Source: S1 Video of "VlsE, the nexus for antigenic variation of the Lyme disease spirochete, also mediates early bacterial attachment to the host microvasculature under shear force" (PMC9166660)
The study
The authors inject fluorescent Borrelia burgdorferi into the tail vein of mice and film small vessels near the knee joint by spinning disk confocal intravital microscopy, testing whether VlsE has any part in how bacteria behave at the vessel wall under blood flow.

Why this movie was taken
It compares three versions of one high-passage, non-infectious strain (B31-A) in anaesthetised BALB/c mice. Left, "No VlsE": control strain lacking VlsE. Middle, "+VlsE": the strain producing wild-type VlsE from a plasmid. Right, "+VlsE ECM": the strain producing VlsE with four lysines of one helix changed to methionine. Green is GFP made by the bacteria; red is an anti-CD31 (PECAM-1) antibody marking blood vessels. The panels show different vessels. Filming took place between 5 and 45 min after injection. Each panel has its own clock (top right), running from 0 to about 30 s; the axis marker at bottom left reads 22 µm in x and 24 µm in y.

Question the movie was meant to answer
How do bacteria of the three strains behave in the vessels, and does this differ between them?

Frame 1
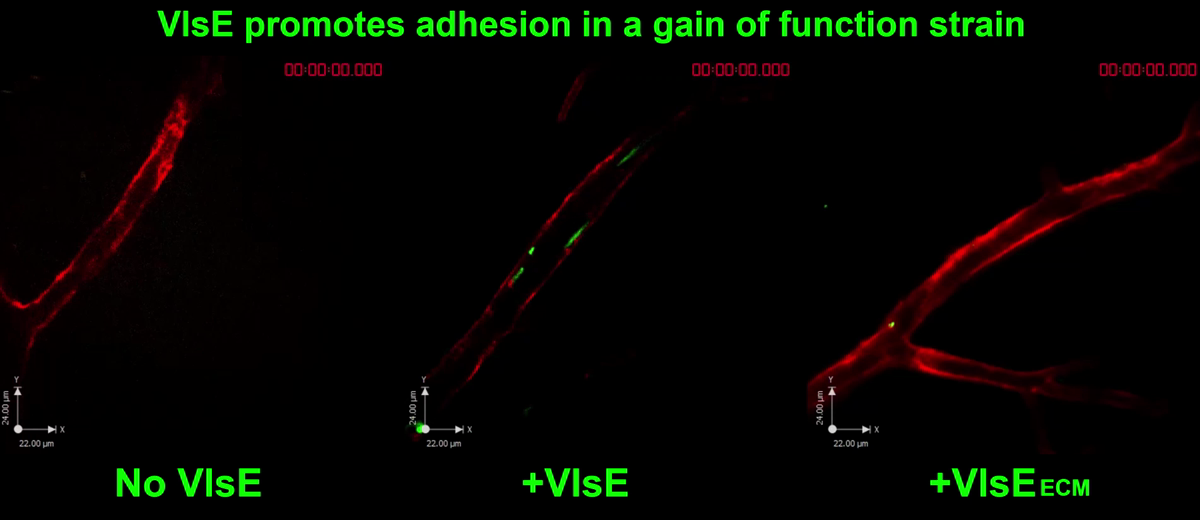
These are small vessels near the mouse knee, with CD31-marked walls roughly 10-20 µm apart, the size of small postcapillary venules, though the frame cannot identify vessel type. Anti-CD31 outlines the endothelial cells; the blood flowing between the walls is unlabelled. *Borrelia burgdorferi* is a long, very thin spirochete, and to leave the blood it must first hold on to endothelium against shear. Other work shows that it does so through surface adhesins whose bonds form and break under flow. High-passage B31-A adheres poorly, so adding back one lipoprotein, VlsE, asks whether that protein alone can supply a grip. The ECM version swaps four positively charged lysines for uncharged methionines, probably testing whether VlsE binds negatively charged glycosaminoglycans; later work describes it as a dermatan sulfate-binding adhesin (PMC10434219).

At time zero, the +VlsE vessel holds about four GFP-positive bacteria, and a further GFP-positive object lies just beyond its lower end. The two longest, about 14 and 19 µm, lie parallel to the vessel axis; two shorter ones sit close to one CD31-marked wall. The +VlsE ECM vessel has one small GFP spot near the branch point, and the control vessel has no obvious bacterium. One frame cannot separate attached from passing cells, but in other venules non-interacting spirochetes show only as blurs (PMC2408724), so these crisp outlines suggest slow or arrested ones.

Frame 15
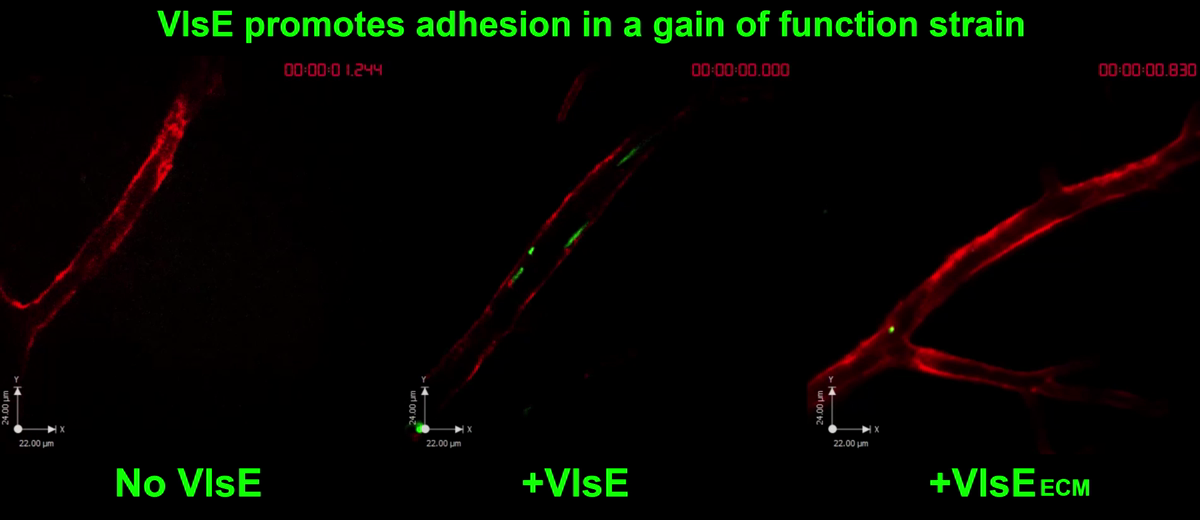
In the +VlsE ECM vessel, one small GFP-positive object resists the blood flow: after 0.83 s it is still beside the branch point. It appears displaced by about 3 µm, but a fixed spot outside the vessel is displaced by the same amount in the same direction, so the tissue moved and the object kept its place on it. In venules of this size blood typically moves at hundreds of micrometres per second, so a freely carried bacterium would have left the field. This one is probably held at the wall, with no sign of creeping or pivoting, though it could be a spirochete seen partly end-on, a trapped fragment or a fluorescent speck in the tissue. A single retained object says little about what the lysine changes do to VlsE, since the strain may keep other weak adhesins.

The control vessel shows no bacterium at 0 or 1.244 s, but fast passers could fall between exposures. The +VlsE clock still reads zero, so the unchanged positions of its bacteria are not yet evidence of attachment.

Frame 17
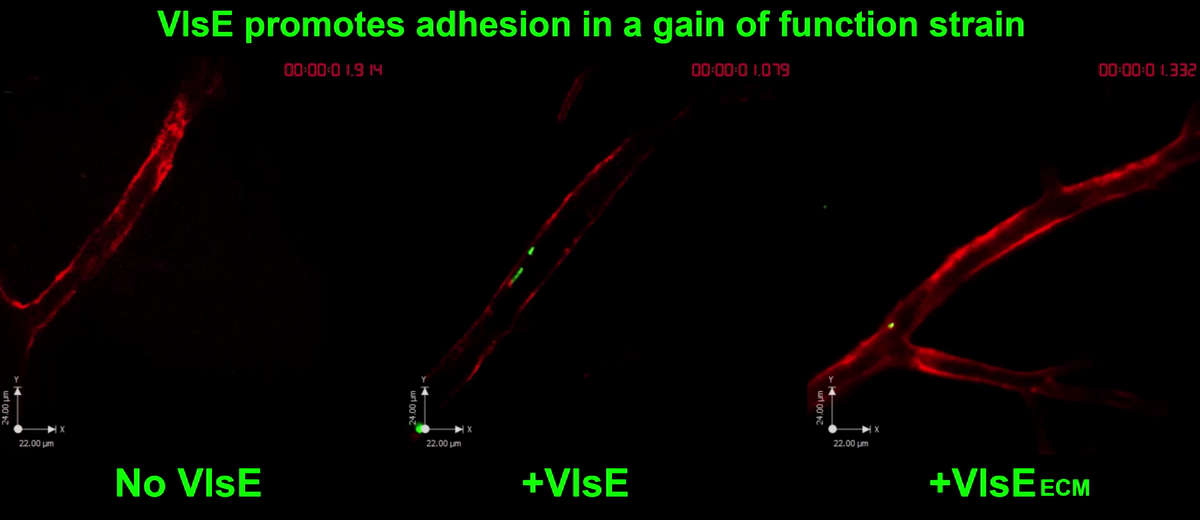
In the +VlsE vessel, the bacteria now separate into two behaviours. Two GFP-positive cells beside one CD31-marked wall keep their place over 1.079 s, while the two longer, dimmer ones, in the upper lumen and by the opposite wall, are gone. The retained pair are probably tethered, with enough bonds to the endothelium to resist drag. The other two were probably carried off by the blood, though they could also have left the focal plane. They were sharp enough at time zero to have been moving slowly, as during a brief tether, but some of their 14-19 µm length may be motion smear, so one exposure cannot say whether they touched the wall.

The +VlsE ECM object is still beside the branch point at 1.332 s, strengthening the case that it is held, and the control vessel still shows no bacterium at 1.914 s. Holding for about a second thus occurs in both VlsE-bearing strains here, but these few cells cannot rank them.

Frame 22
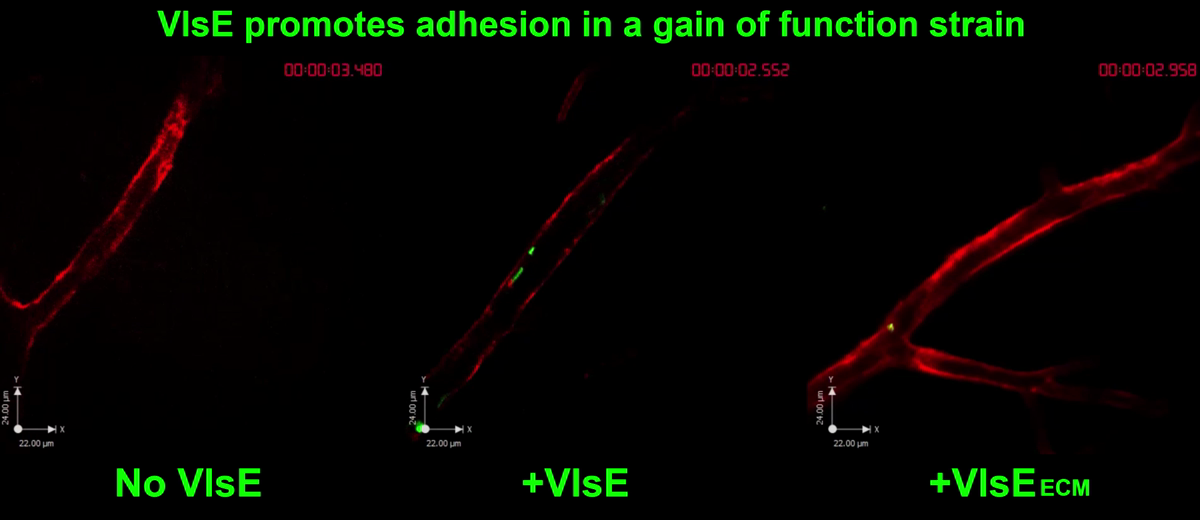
In the +VlsE vessel, the same two bacteria remain held at one wall while others probably pass by in the blood. The pair shows no clear slip for another 1.47 s, about 2.55 s in all. Their bonds are therefore either long-lived or replaced as fast as they break, so that drag never frees the whole cell. Faint GFP signals appear near the opposite wall at about 1.68 s and again at 2.552 s, when another lies at the lower end of the vessel. None persists across neighbouring frames, which fits cells being swept through and supports my reading of the two lost earlier, although brief passage through the focal plane would look similar. Contact with the wall thus does not guarantee capture.

The +VlsE ECM object flickers slightly in shape but stays beside the branch point to 2.958 s. Its GFP-channel signal overlaps CD31, as expected of a bacterium on endothelium, but autofluorescent material could look the same. The control vessel still shows no bacterium, attached or passing, so its adhesion cannot yet be judged.

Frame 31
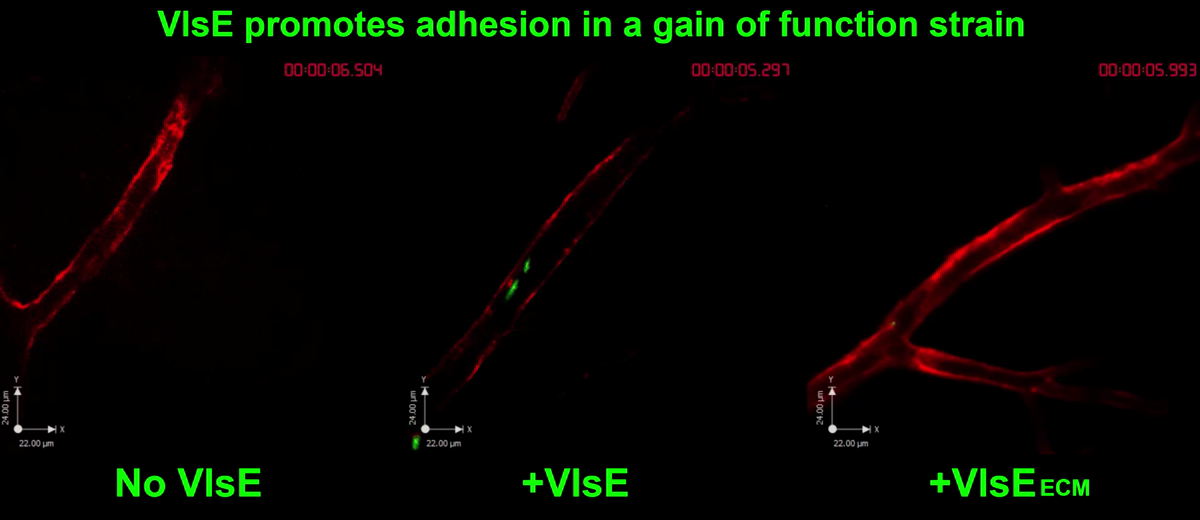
In the +VlsE vessel, the two wall-associated bacteria keep their grip to 4.790 s, then appear roughly 8-9 µm farther along the vessel at 5.297 s. This is probably not slipping: the GFP-positive object beyond the lower end of the vessel, steady until then, shifts by nearly the same distance and direction. Independent bonds would hardly fail in step, so the tissue probably moved, as with a breath. The CD31 outline cannot test this, because it does not change at all during the recording and appears to be a single reference image. Other bacteria appear near the opposite wall at 2.935, 3.542 and 3.824 s. If the last two are one cell, it covers about 55 µm in 0.28 s, nearly 200 µm/s. Another GFP-positive cell lies outside the marked walls at 3.824 s, probably in a faintly marked neighbouring vessel. All are gone by 4.113 s.

In the +VlsE ECM vessel, a faint elongated bacterium appears in the main branch only at 4.141 s, so this strain is circulating too. Its retained object persists but dims from 5.713 s. The fixed spot outside the vessel fades over the same moments, so the tissue is probably leaving focus. The control vessel still shows no clear bacterium.

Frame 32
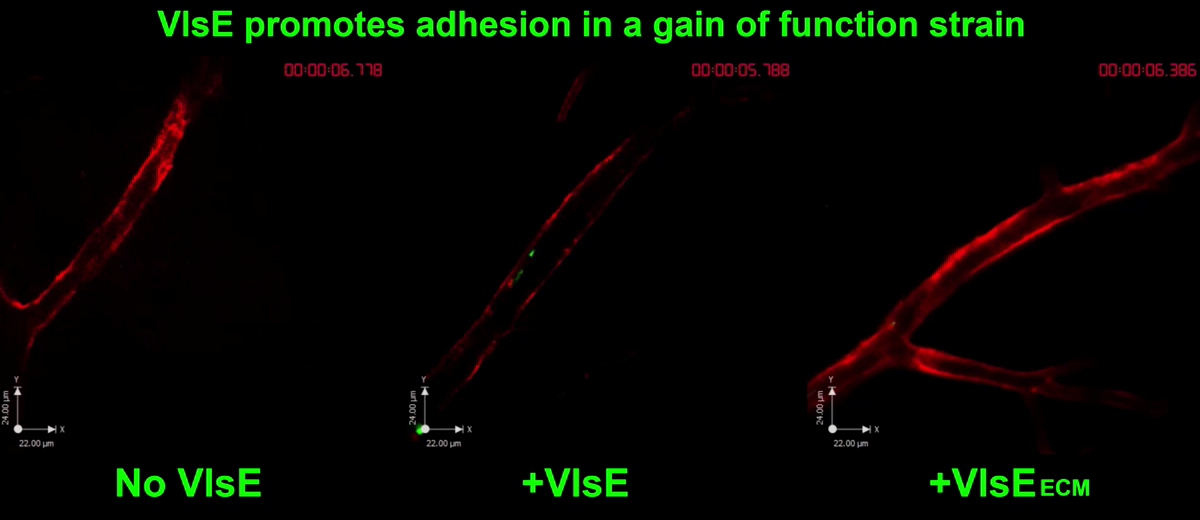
The +VlsE bacteria kept their attachment through the jolt: all three, the wall-associated pair and the one beyond the vessel's lower end, move back together by about 8 µm between 5.297 and 5.788 s, reversing the earlier shift. Blood flow would not normally push separate bacteria out and back by equal amounts, so this supports tissue motion, perhaps a breath, over synchronized slipping. The CD31-marked walls stay exactly still only because that channel is a fixed reference, so a bacterium's position against the wall is reliable only when the tissue is at rest. The pair now looks thinner and dimmer, probably from a change in focus, though partial peeling from the wall cannot be excluded. Holding has thus lasted about 5.8 s.

The +VlsE ECM object is still beside the branch point at 6.386 s but fainter than at 5.993 s. Because it has dimmed in place alongside a fixed spot outside the vessel, focal drift explains the fading better than detachment. The control vessel still shows no clear bacterium at 6.778 s.

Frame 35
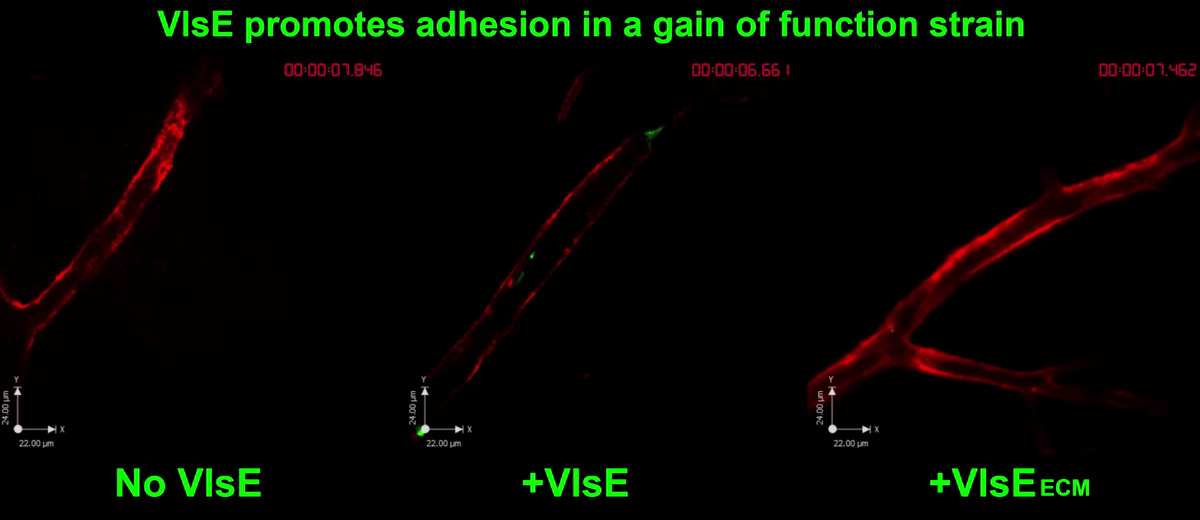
In the +VlsE vessel, another GFP-positive bacterium, or a small tangle of them, reaches the upper end of the imaged lumen at 6.661 s, where nothing was visible at 6.387 s. Its signal spans about 10 µm in a bent, branched shape across the narrowing vessel, unlike the streaks aligned with flow seen earlier. A spirochete caught at one end and folded by the blood could look like this, as could two overlapping cells or one tumbling through the focal plane. Only its persistence in later frames would indicate capture.

The wall-associated pair stays in place through 6.661 s, as does the bacterium beyond the vessel's lower end. With no further jolt, their steady positions fit firm tethering, with bonds that keep withstanding or replacing those lost to drag.

The +VlsE ECM object remains faintly visible beside the branch point at 7.462 s. The control vessel still shows no clear bacterium at 7.846 s, so the movie has yet to show a control cell meeting the wall and failing to hold.

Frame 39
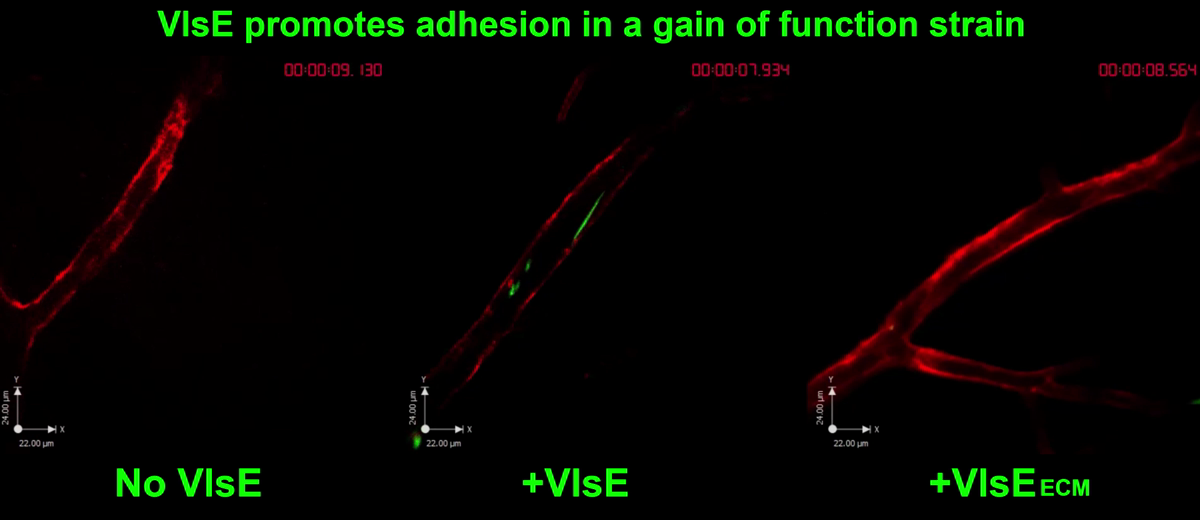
The bent +VlsE bacterium was not captured: it is gone from the upper vessel by 6.987 s, so it was probably tumbling or folding as blood carried it past. Later passers are equally brief: a faint patch in mid-lumen at 6.987 s, weak signals in the upstream or downstream continuation at 7.368 and 7.546 s, and now a flow-aligned streak near the opposite wall. That streak spans about 30 µm, longer than a typical spirochete, so it is probably a moving cell smeared by exposure, or two cells end to end.

The wall-associated pair stays attached to 7.934 s. They and the bacterium beyond the lower end shift together by about 6-8 µm at 6.987 s, return by 7.368 s, then shift again at 7.934 s. This repetition strengthens the case for tissue motion rather than slipping.

The +VlsE ECM object remains at the branch point at 8.564 s, while another bacterium appears beyond the far end of the side branch. The control vessel still shows none at 9.130 s.

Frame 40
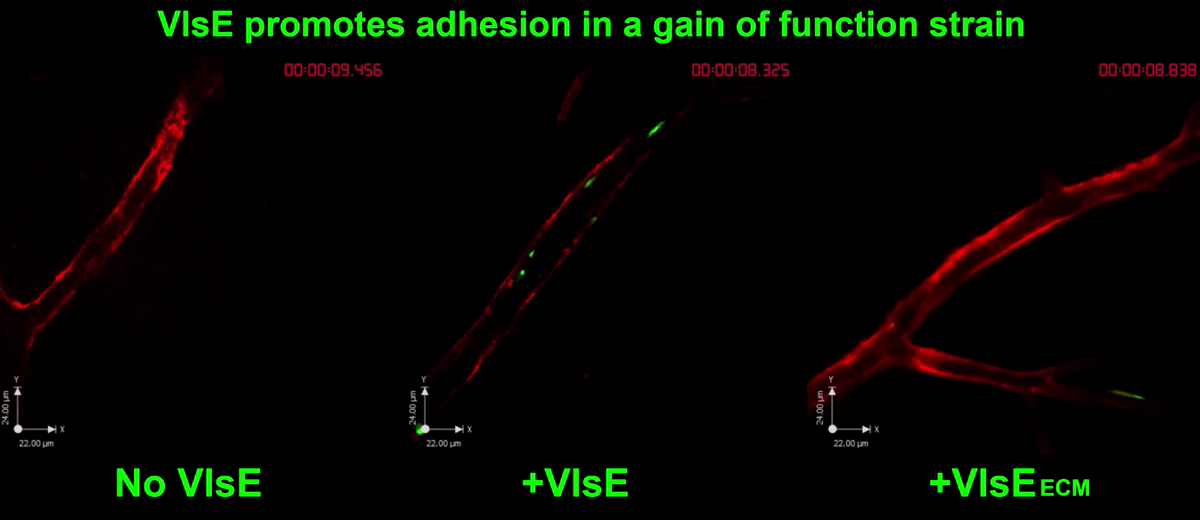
In the +VlsE vessel, more bacteria now meet the endothelium, but whether any of them holds is not yet known. The long streak is gone by 8.325 s, so that cell was probably passing in the blood. Three GFP-positive cells appear where none was clear 0.39 s earlier: one about 10 µm long in the narrowing upper vessel, and shorter ones by each CD31-marked wall. Their compact outlines would suit slowing or brief tethering, but the bent cell at 6.661 s looked promising too and did not stay.

The original pair and the bacterium beyond the lower end return together by about 7-10 µm and sharpen, completing another tissue jolt with their attachment intact.

In the +VlsE ECM vessel, a flow-aligned bacterium lies in the far side branch. If it is the cell seen beyond that end 0.27 s earlier, it moved about 40 µm, roughly 150 µm/s, consistent with blood carriage. The object at the branch point is barely visible. The control vessel still shows no clear bacterium.

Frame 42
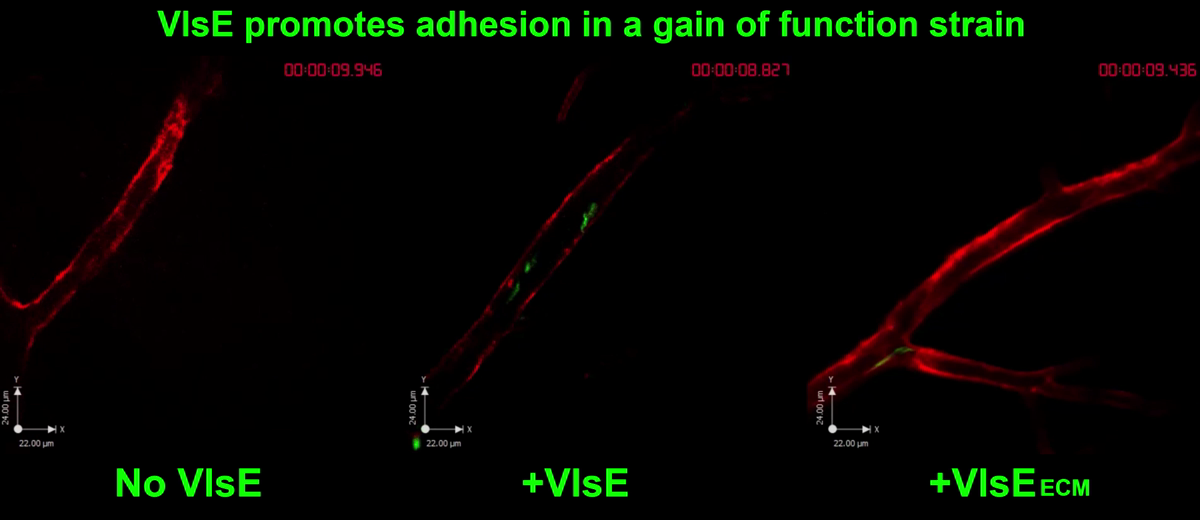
In the +VlsE vessel, two of the three newly arrived bacteria are travelling along the vessel rather than holding. While the original pair stays fixed, the cell in the narrow upper segment advances about 15 µm and the one by the near wall about 10 µm in 0.109 s. That is roughly 90-135 µm/s, modest for typical venular blood, so slow flow near the wall or brief, rapidly broken bonds could both explain it. My suggestion that their compact outlines might mean tethering is weakened. The third cell has vanished by 8.434 s. A ragged GFP-positive cell by the opposite wall at 8.827 s could be the upper one after about 45-50 µm more travel, or a newcomer.

The original pair and the bacterium beyond the lower end then shift together by about 7-11 µm, another probable tissue jolt.

In the +VlsE ECM vessel, an elongated bacterium bends through the branch mouth, probably in transit; the formerly retained object is no longer clear. The control still shows no clear bacterium.

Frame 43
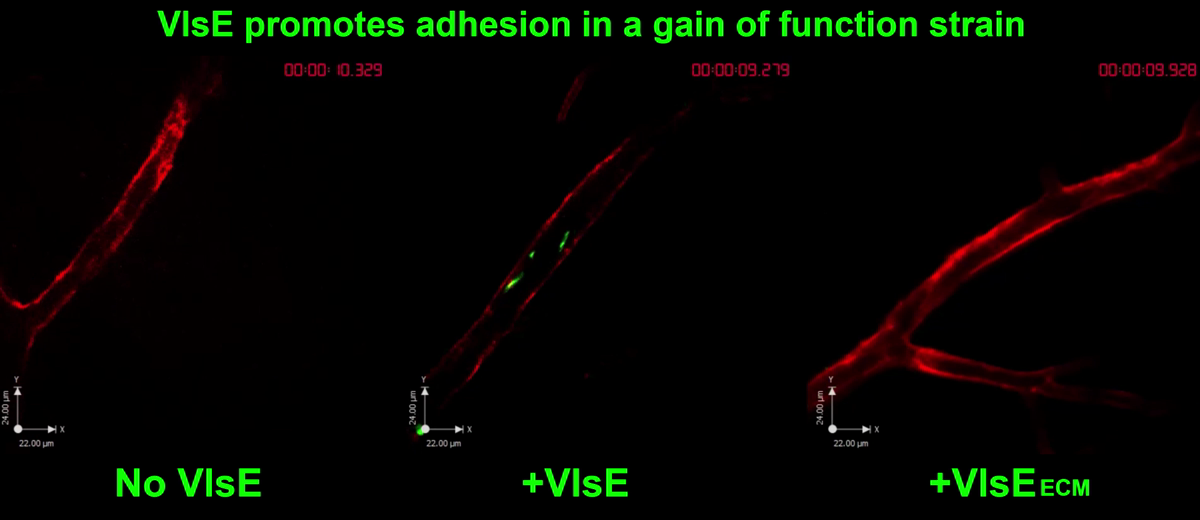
In the +VlsE vessel, a bacterium near the opposite wall may be slowing, while the original pair keeps its hold. If the compact cell at 9.279 s is the ragged one seen at 8.827 s, it has moved about 20 µm along the vessel, or about 25 µm allowing for tissue motion. That averages roughly 45-60 µm/s, below the 90-135 µm/s measured earlier. Transient bonds could be braking it, but slower flow near the wall or a different cell could look the same.

The pair and the bacterium beyond the lower end return together by about 6-8 µm and sharpen, completing another tissue jolt with attachment intact. GFP signal at the lower resident has more than doubled since 8.827 s, while its partner has not brightened, so a second bacterium probably now lies over it, against the same wall. The bright signal overlaps a CD31-rich patch, but with a newcomer probably present and the CD31 outline fixed, this does not show what anchors the resident.

The +VlsE ECM cell in the branch mouth is gone within 0.49 s, probably swept away, and the formerly retained object remains undetectable. The control still shows no clear bacterium.

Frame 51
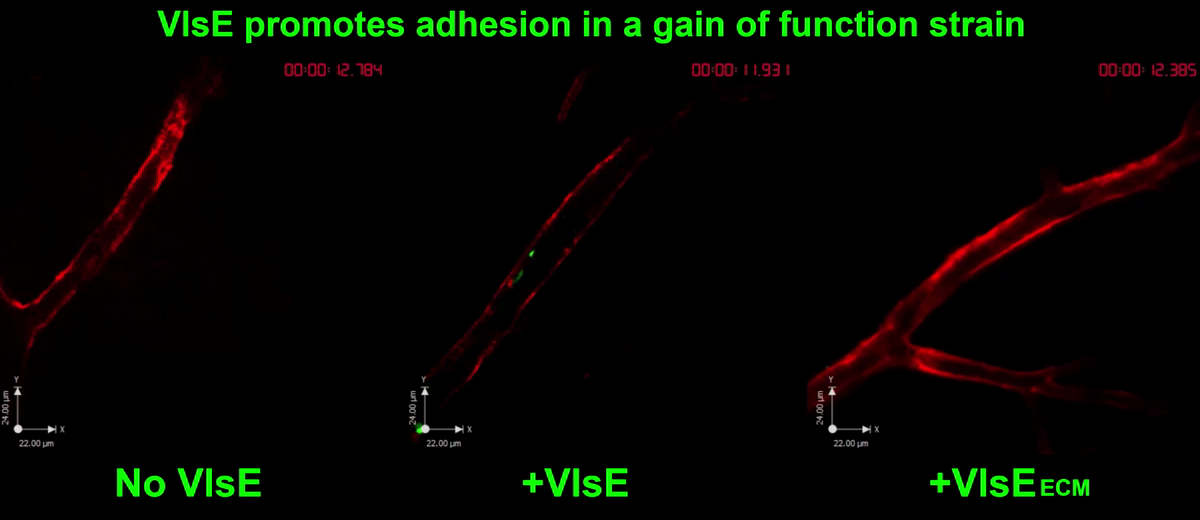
In the +VlsE vessel, a bacterium drags past the wall-associated pair while the pair keeps its place, now for 11.9 s. The bright signal at the lower resident separates at 9.500 s into the dim resident and a second cell about 12 µm farther along the same wall. This cell then moves another 9 µm by 9.893 s and 9 µm more by 10.069 s, about 25 and then 50 µm/s, changing its bend and angle as it goes, and is gone by 10.573 s. In other venules, spirochetes taking 1-20 s per 100 µm are scored as dragging along the endothelium (PMC2408724), and this cell, near 30 µm/s overall, fits that range. Bonds that form and break along its length would give such stop-start travel, though flow speed here is unmeasured.

The upper resident stays compact, while its partner alternates between compact and dim, elongated outlines without moving on. It may swing about a tether, though focus changes would look similar. Another cell, about 10 µm long, lies beside the pair at 11.539 s and is gone by 11.931 s, showing no lasting capture.

Neither the +VlsE ECM nor the control vessel shows a clear bacterium over this interval.

